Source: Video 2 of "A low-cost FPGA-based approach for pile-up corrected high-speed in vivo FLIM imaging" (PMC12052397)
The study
The authors build low-cost photon-counting electronics for two-photon fluorescence lifetime imaging (FLIM), with a correction for distortions at high photon count rates, and test them on simulations, dye solutions, mouse brain slices and living mice.

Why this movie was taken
To test fast lifetime imaging in tissue. It shows an acute cortical slice (34 °C) from a transgenic mouse expressing the ATP sensor ATeam1.03YEMK in neurons. NaN3 (5 mM), which blocks mitochondrial respiration, is applied from about 60 s (grey bar). Colour is fluorescence lifetime per pixel (method of moments, 1.2 ns blue/violet to 2.2 ns red), not intensity. Left: 3 Hz; right: the same data binned over three frames, 1 Hz. Both are at 128 x 128 pixels ("128p"); Video 1 shows 256 x 256. Bottom: frame-averaged lifetime, axis inverted, whole trace drawn throughout; the red line marks current time. Recording is 50 s per minute with 10 s gaps, 0 to about 230 s, played 10x faster. Scale bar probably 40 µm (from the matching figure).

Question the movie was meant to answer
Does the sensor's lifetime change during NaN3 application, when and where, and how well is this seen at each frame rate?

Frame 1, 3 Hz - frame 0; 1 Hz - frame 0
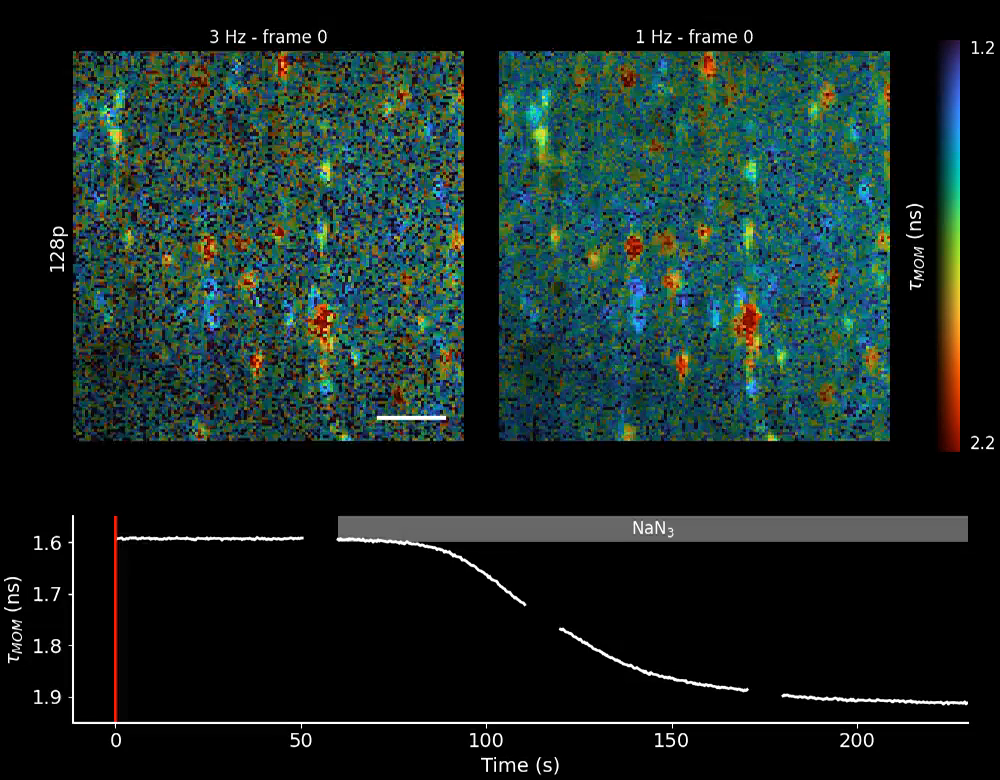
Cortical neurons here carry ATeam1.03YEMK, a FRET sensor built around an ATP-binding bacterial ATP synthase epsilon subunit. ATP binding folds the sensor and brings its cyan donor close to its yellow acceptor, so more energy is transferred and the donor lifetime shortens; losing ATP lengthens it. In cortical tissue, mitochondrial respiration supplies most of the ATP, and ion pumping, chiefly by the Na⁺/K⁺-ATPase, consumes much of it. Azide will block cytochrome c oxidase, testing how long glycolysis and phosphocreatine can sustain ATP without respiration.

Now, before azide, supply and demand appear balanced: the field-averaged lifetime is near 1.59 ns. Most of the field has a short lifetime, consistent with ATP-replete sensor, and this diffuse signal is probably neuropil, the mesh of dendrites and axons. Brighter, tapering profiles embedded in it look like cell bodies, some sending out parallel processes, probably apical dendrites; many are slightly shorter-lived than the neuropil, at 1.47–1.56 ns. Some twenty other bodies, mostly about 10 µm across, and one larger, tapering one read longer, at 1.75–1.95 ns. They could be ATP-poor, injured neurons, but altered sensor or added autofluorescence could also explain them. These local values come from the 256 × 256 version of this recording, which matches the average trace; the 128 × 128 colours exaggerate the differences. Binning to 1 Hz makes them clearer, because single 3 Hz pixels are photon-limited.

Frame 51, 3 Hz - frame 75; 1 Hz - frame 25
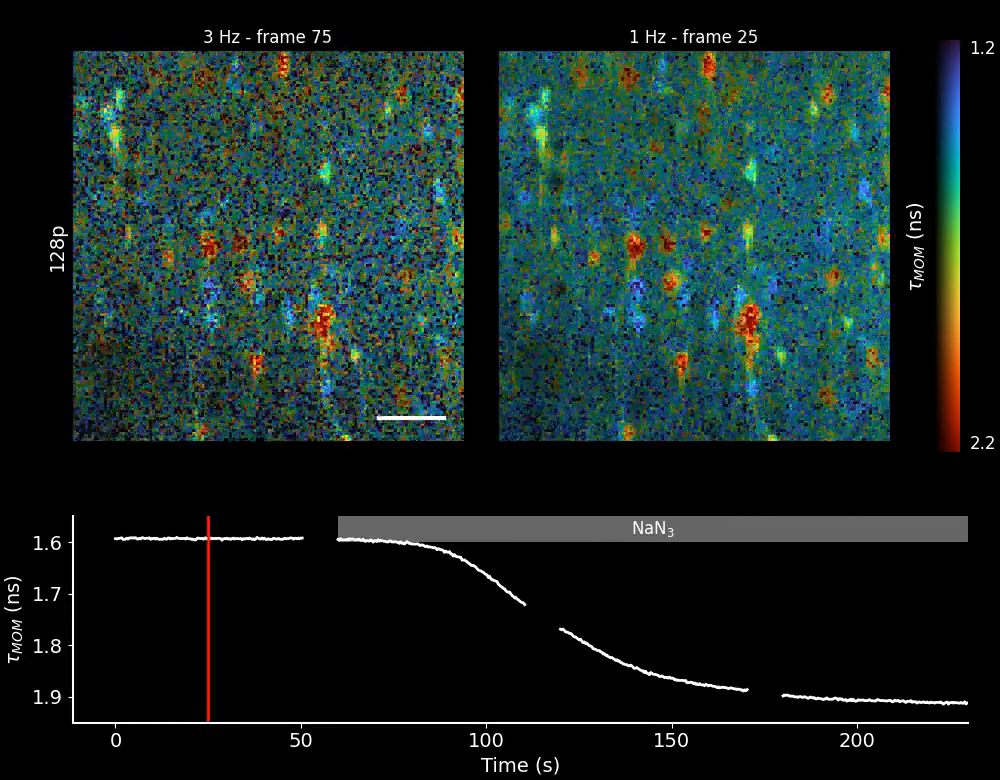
The neurons hold their ATP steady over these 25 s of baseline: the field-averaged lifetime stays at about 1.59 ns, and the diffuse, presumed neuropil signal shows no drift or spreading change. This is a steady state rather than metabolic rest. ATP is probably still being consumed and remade continuously, with creatine kinase buffering brief mismatches, so a flat lifetime reports balance and not the rate of turnover. It also gives no sign that the laser scanning itself is draining ATP.

The compact long-lifetime spots and the soma-sized body keep their positions and their contrast with the surroundings, and so do the neighbouring short-lifetime profiles. That persistence argues against photon noise or brief bursts of activity, but it does not separate ATP-poor, injured neurons from autofluorescence or altered sensor. Azide may help: structures already lacking ATP, or not reporting it, should lengthen their lifetime less than the surrounding tissue.

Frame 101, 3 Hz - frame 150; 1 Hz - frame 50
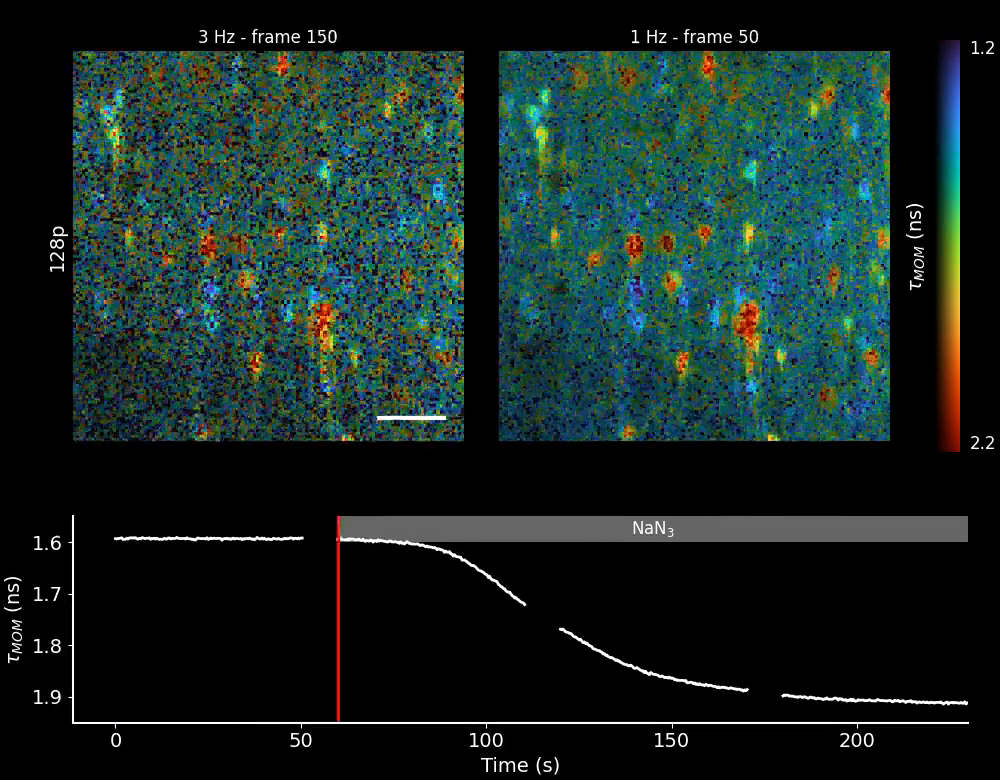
The neurons reach the start of azide with their ATP balance unchanged. The field-averaged lifetime is still about 1.59 ns, level with the baseline before the 10 s recording gap, and neither the presumed neuropil nor the long-lifetime spots and soma-sized body have visibly shifted. With a full baseline this stable, a later sustained lengthening is hard to blame on slow rundown of the slice or on scanning.

The lack of an immediate response doesn't show that the neurons can do without respiration. Azide must first wash into the chamber and diffuse through the tissue to reach cytochrome c oxidase, so respiration is probably still running. Even once it is blocked, phosphocreatine and faster glycolysis should delay the fall in ATP. Sensor saturation probably hides less than it might seem: YEMK has an affinity of about 1.2 mM in vitro at 37 °C, but about 2.6 mM when calibrated inside neurons at room temperature, close to resting ATP of roughly 2 mM (PMC7186936). If that holds in this slice, even a modest fall should show, so a lag after this point would mainly reflect drug delivery and metabolic buffering.

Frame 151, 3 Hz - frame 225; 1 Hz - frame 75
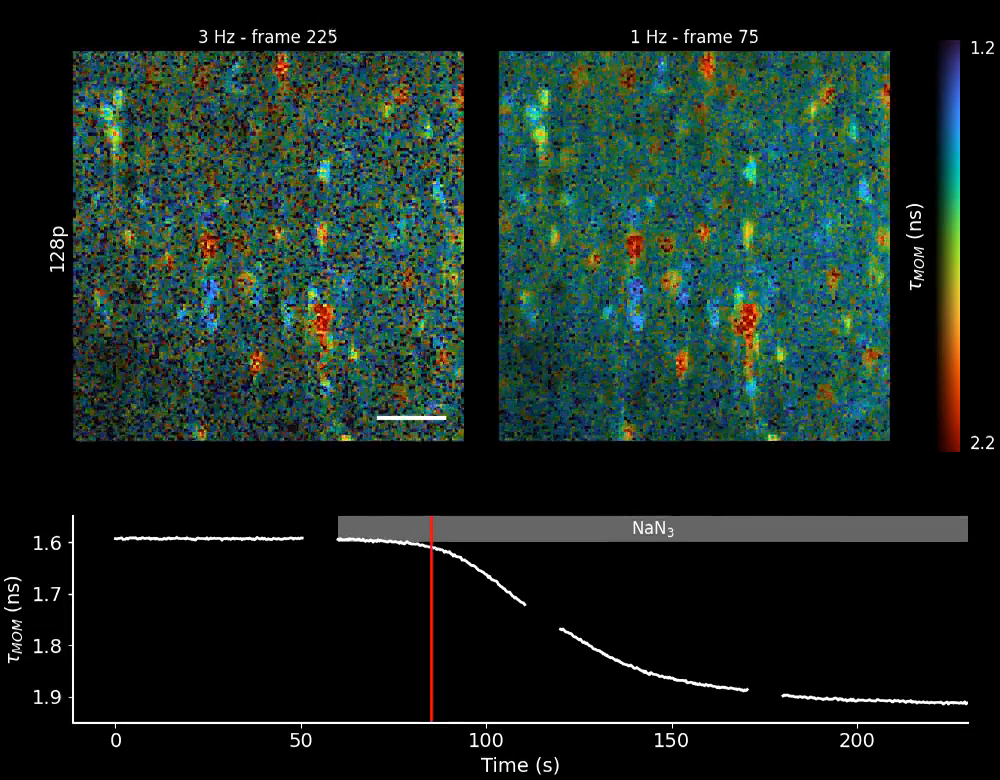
The neurons are beginning to lose ATP: about 25 s into azide, their average lifetime has lengthened from about 1.59 to 1.61 ns. The loss starts almost imperceptibly and clearly picks up in the last 10 s, a departure from the flat baseline too steady to be noise.

This slow start fits azide still building up in the tissue while phosphocreatine and glycolysis cover part of the lost mitochondrial supply. The acceleration probably means that demand is now outrunning those buffers. The trace cannot separate drug arrival from buffering.

Cells do not start together. At least four cell bodies have already lengthened by about 0.04 ns, roughly four times as much as the presumed neuropil (about 0.01 ns), while the shortest-lived body and others match the neuropil's small rise or lag it. Because early and late cells lie among one another rather than on one side, unequal demand or reserves explain this better than uneven drug arrival. No front crosses the neuropil, so nothing yet suggests a spreading depolarization. The long-lifetime bodies have hardly changed, but with so little loss anywhere, the test of whether they respond less remains open. Such small shifts appear only with averaging.

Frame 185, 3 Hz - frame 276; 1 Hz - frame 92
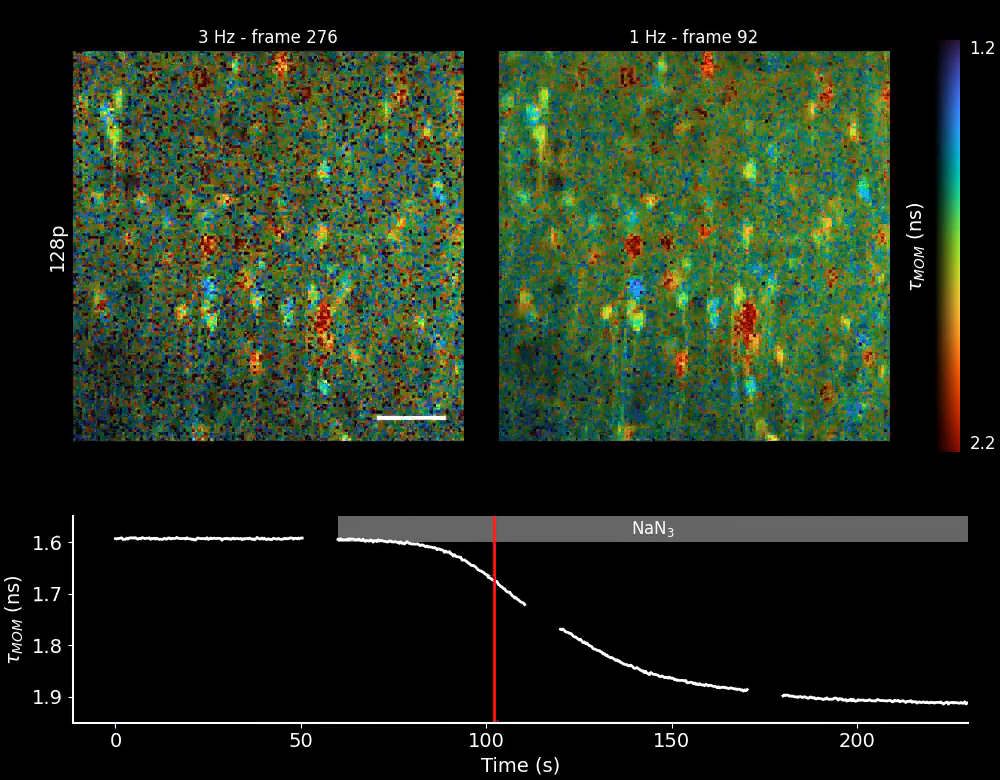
The neurons are now losing ATP quickly and across most of the field. Their average lifetime lengthens from about 1.61 to 1.67 ns in 17 s, accelerating to roughly 0.005 ns per second. Consumption, probably still dominated by ion pumping, evidently exceeds what glycolysis and the remaining phosphocreatine can replace. The presumed neuropil shifts nearly everywhere together, without a travelling front, as expected if azide enters through the slice surface and reaches this plane fairly evenly. It also grows about 6–7% brighter after a steady baseline. That independently supports FRET loss, because a donor passing on less energy emits more; azide without glucose raised cyan emission in the same way in axons carrying this sensor (PMC5415357).

The decline is not equal, however. Nearly half of the bright cell bodies lengthen past their surroundings, and in one vertically stacked pair, one body reaches about 1.67 ns while its neighbour stays near 1.52. Several others barely change, perhaps because they have more phosphocreatine, more glycolytic capacity or lower demand.

The core of the large, soma-sized body hardly moves, but smaller long-lived bodies begin to lengthen, from about 1.80 to 1.83 ns, so they are not wholly unresponsive.

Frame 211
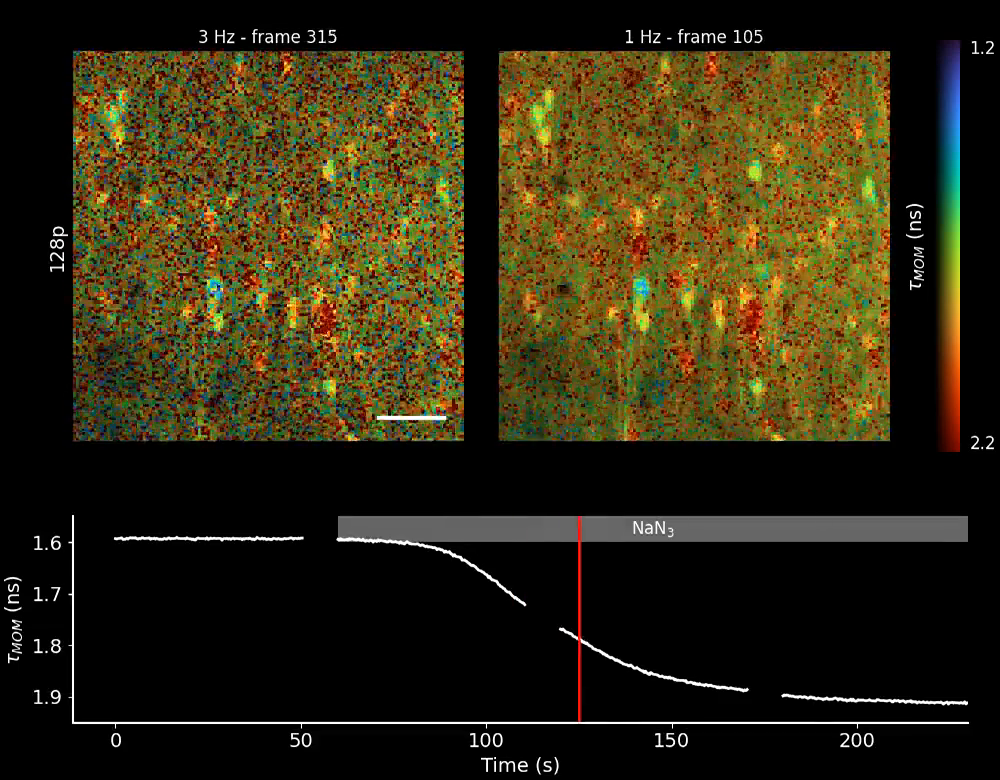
The neurons keep losing ATP at an almost unbroken pace: their average lifetime lengthens from about 1.67 to 1.79 ns in 23 s. The curve resumes after the recording gap roughly where its earlier slope would place it, arguing against a sudden, field-wide ATP collapse during the gap. Consumption therefore still outpaces glycolysis and any remaining phosphocreatine. About 60% of the eventual lifetime change is complete; a steady lifetime slope need not mean constant ATP loss.

The presumed neuropil, now near 1.77 ns, is catching up with the early-depleting cell bodies, though nearly all of these remain level or slightly ahead; only one, the lower body of the stacked pair, has clearly fallen behind. Some laggards join the decline: one lengthens to the neuropil's level, while others, including the shortest-lived at about 1.59 ns, remain well behind. This makes complete azide resistance unlikely for those cells and fits better buffering or lower demand.

The large body's core stays long-lived, losing contrast as its surroundings catch up, while smaller long-lived bodies lengthen to about 1.87 ns. The tissue itself has begun to move, by about 2.5 µm since just before azide. This could be drift or the start of swelling as ion pumps fail.

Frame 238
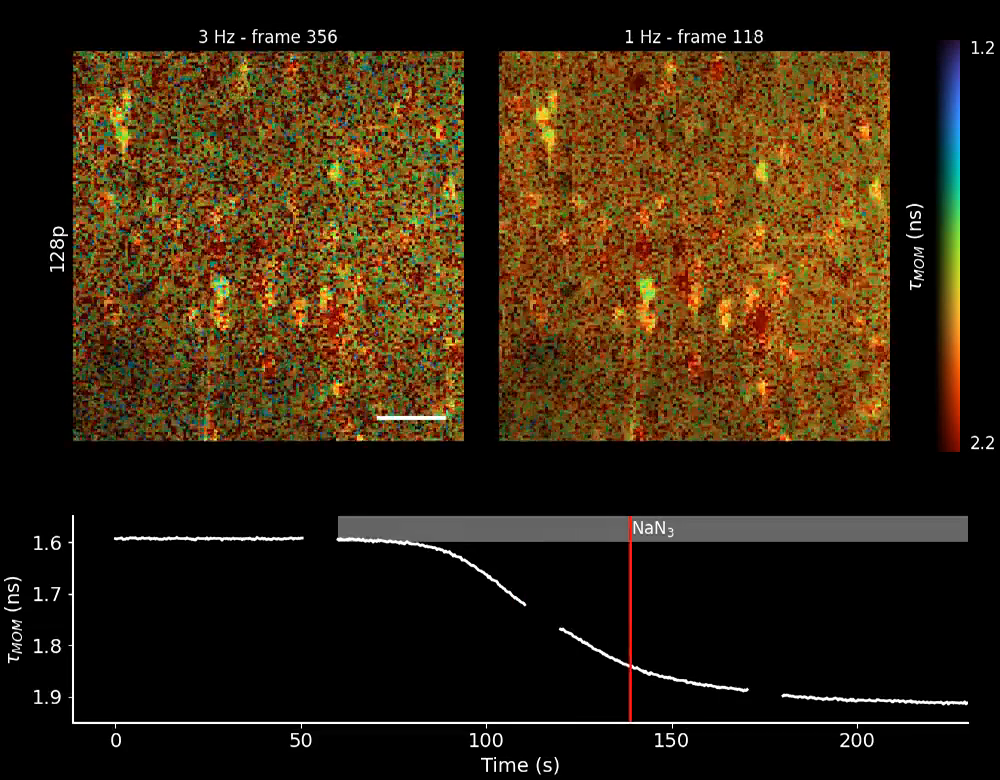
The neurons are still losing ATP, but the averaged signal is now slowing: lifetime lengthens from about 1.79 to 1.84 ns in 14 s, with the slope easing from roughly 0.005 to 0.003 ns per second. Nearly 80% of the eventual change is complete. Probably most sensor molecules have released their ATP, leaving little left to report, although falling consumption as pumps run short of ATP, or continuing glycolysis, could also flatten the curve.

The better-protected cell bodies are now giving way. The shortest-lived one lengthens from about 1.59 to 1.75 ns, three times as fast as the neuropil, and another passes from about 1.69 to 1.82 ns, matching its surroundings. This strengthens the case for delayed depletion, perhaps from larger reserves or lower demand, rather than resistance; an adjoining pair of bright bodies still lags.

The presumed neuropil lengthens broadly without a front. The large body's core stays long-lived, while smaller long-lived bodies reach about 1.90 ns, so they carry some responsive sensor. Tissue displacement grows from about 2.5 to 6 µm, and landmarks spread apart by about 0.7% along the direction of movement. Uniform drift would not spread them, so early swelling is possible, though a change of focal plane could contribute.

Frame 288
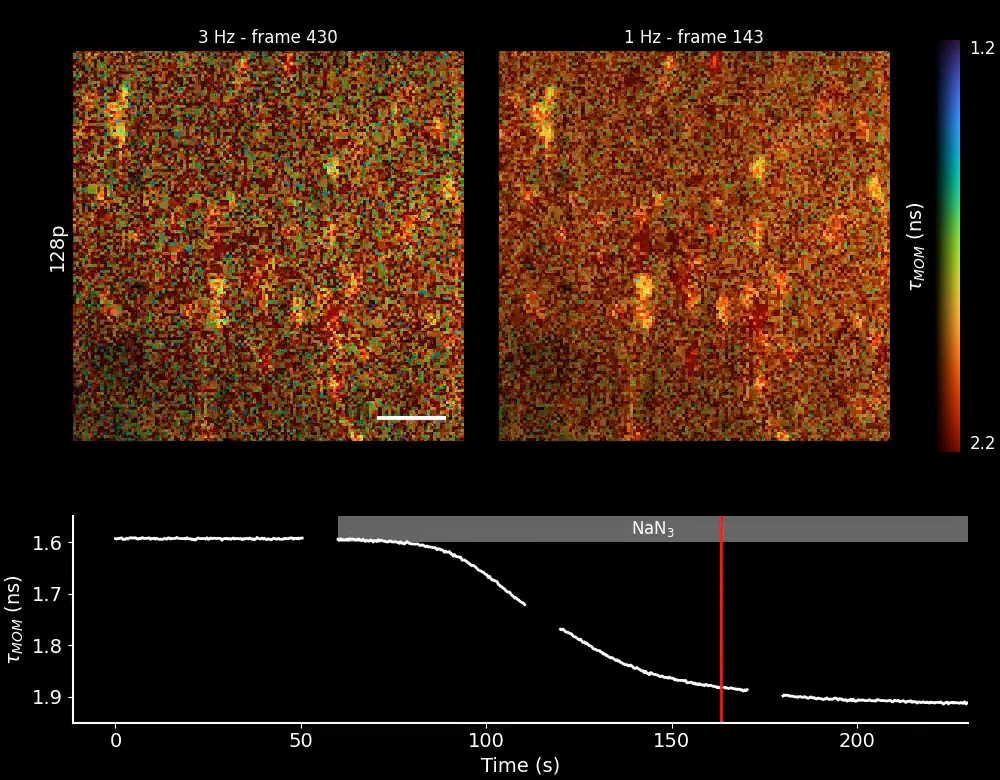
The neurons are approaching a low-ATP plateau: over about 25 s their average lifetime lengthens only from about 1.84 to 1.88 ns, with the slope easing from roughly 0.003 to 0.001 ns per second and about 90% of the eventual change complete. The smooth slowing fits a sensor running out of bound ATP, so ATP could keep falling with little further signal. Acid from faster glycolysis is a less likely contributor: YEMK is reported to be almost insensitive to physiological pH, and acceptor emission barely changed in azide-treated axons (PMC5415357).

The late-depleting cell bodies continue to lose ATP. The shortest-lived one lengthens from about 1.75 to 1.82 ns, narrowing its gap to the presumed neuropil, now near 1.86, while the lagging adjoining pair lengthens to about 1.82 and stays behind. Some ATP probably persists there, supporting delayed depletion, though residual sensor differences could also explain the gap.

The smaller long-lived bodies lengthen to about 1.93 ns and stand out less as the neuropil approaches them; the large body's core is nearly static. Donor brightness in the neuropil is now nearly a fifth above baseline, in step with its longer lifetime. No front or second acceleration appears.

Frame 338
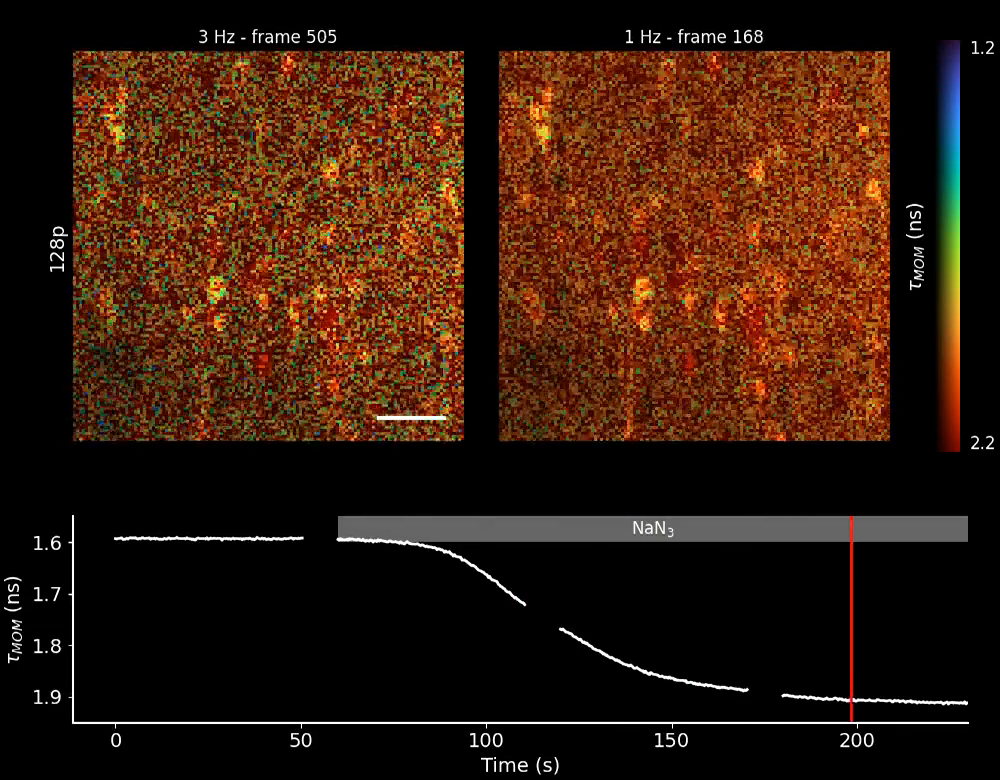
The neurons have nearly reached their low-ATP plateau: over about 35 s, including a recording gap, average lifetime lengthens only from about 1.88 to 1.90 ns. The slope has fallen below 0.0005 ns per second, with about 98% of the eventual change complete. Glycolysis has not restored the sensor's ATP-bound state. The plateau could mean that ATP is nearly exhausted or that scarce ATP is held steady near the sensor's lower limit. With so little signal range left, it also cannot exclude a late depolarization.

Most late cell bodies have now converged on the presumed neuropil, near 1.89 ns. A few, including the shortest-lived one and the adjoining pair, still read about 1.82–1.85 ns. Because this gap of about 0.05 ns persists as the average flattens, larger reserves alone explain it less well; sustained glycolysis, lower demand or a different sensor baseline are plausible. The long-lived bodies still read above the neuropil, at about 1.94 ns. Either the neuropil retains a little bound ATP or those bodies contain a longer-lived signal unrelated to ATP.

Neuropil brightness slips by about 3% while lifetime still lengthens, so something other than FRET now dims it: bleaching, a focus change or dilution by swelling.

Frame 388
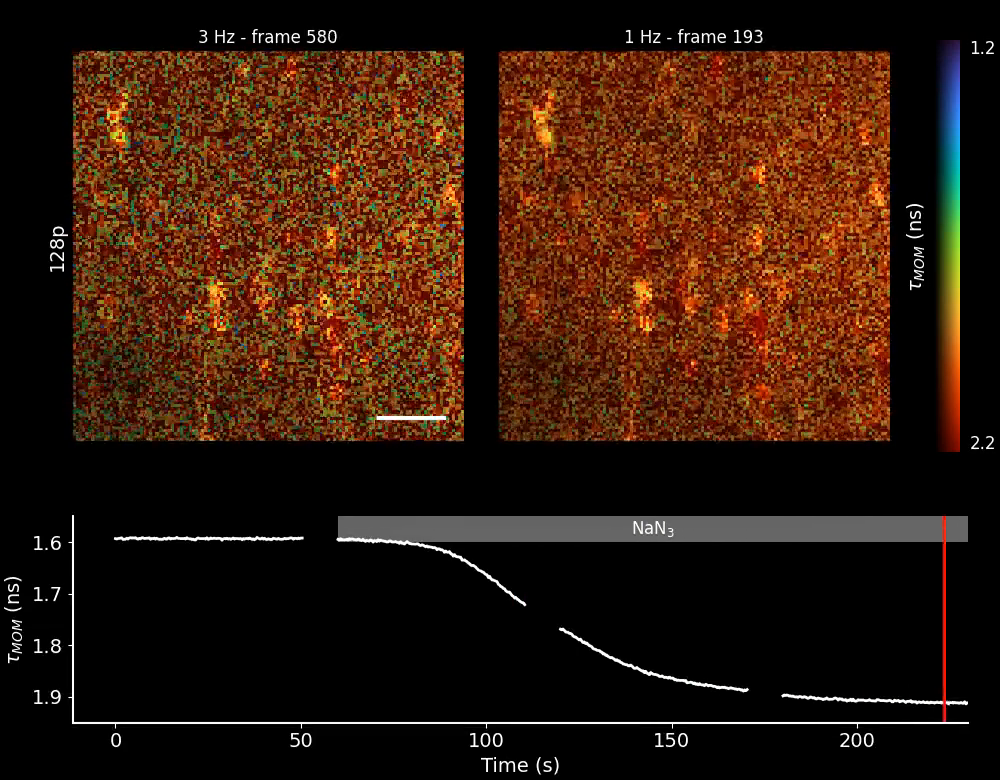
The neurons have settled at their low-ATP plateau: over 25 s their average lifetime lengthens by only about 0.005 ns, to roughly 1.91 ns, and the presumed neuropil shows no further clear change. Neither recovery nor a second fall appears, so glycolysis has not visibly rebuilt ATP in the nearly three minutes since azide was applied. Whether ATP is exhausted or held low is still open. Washout, which would test reversibility, is not shown.

Most cell bodies are now indistinguishable from the neuropil. The adjoining pair, the formerly shortest-lived body and one other remain about 0.04–0.05 ns shorter, near 1.84–1.85 ns, a small but steady gap. A gap that outlasts the decline weakens simple delay as the full explanation and favours some sustained ATP supply, lower demand or a different sensor baseline. The long-lived bodies remain about 0.05 ns above the neuropil. These local differences are readable at 1 Hz, while 3 Hz adds little on a plateau this slow.

The tissue keeps deforming although the sensor has flattened: landmarks are now about 1.5% farther apart along one axis and 0.7% along the other. Continuing swelling after ATP loss would produce this, although vertical movement could too.

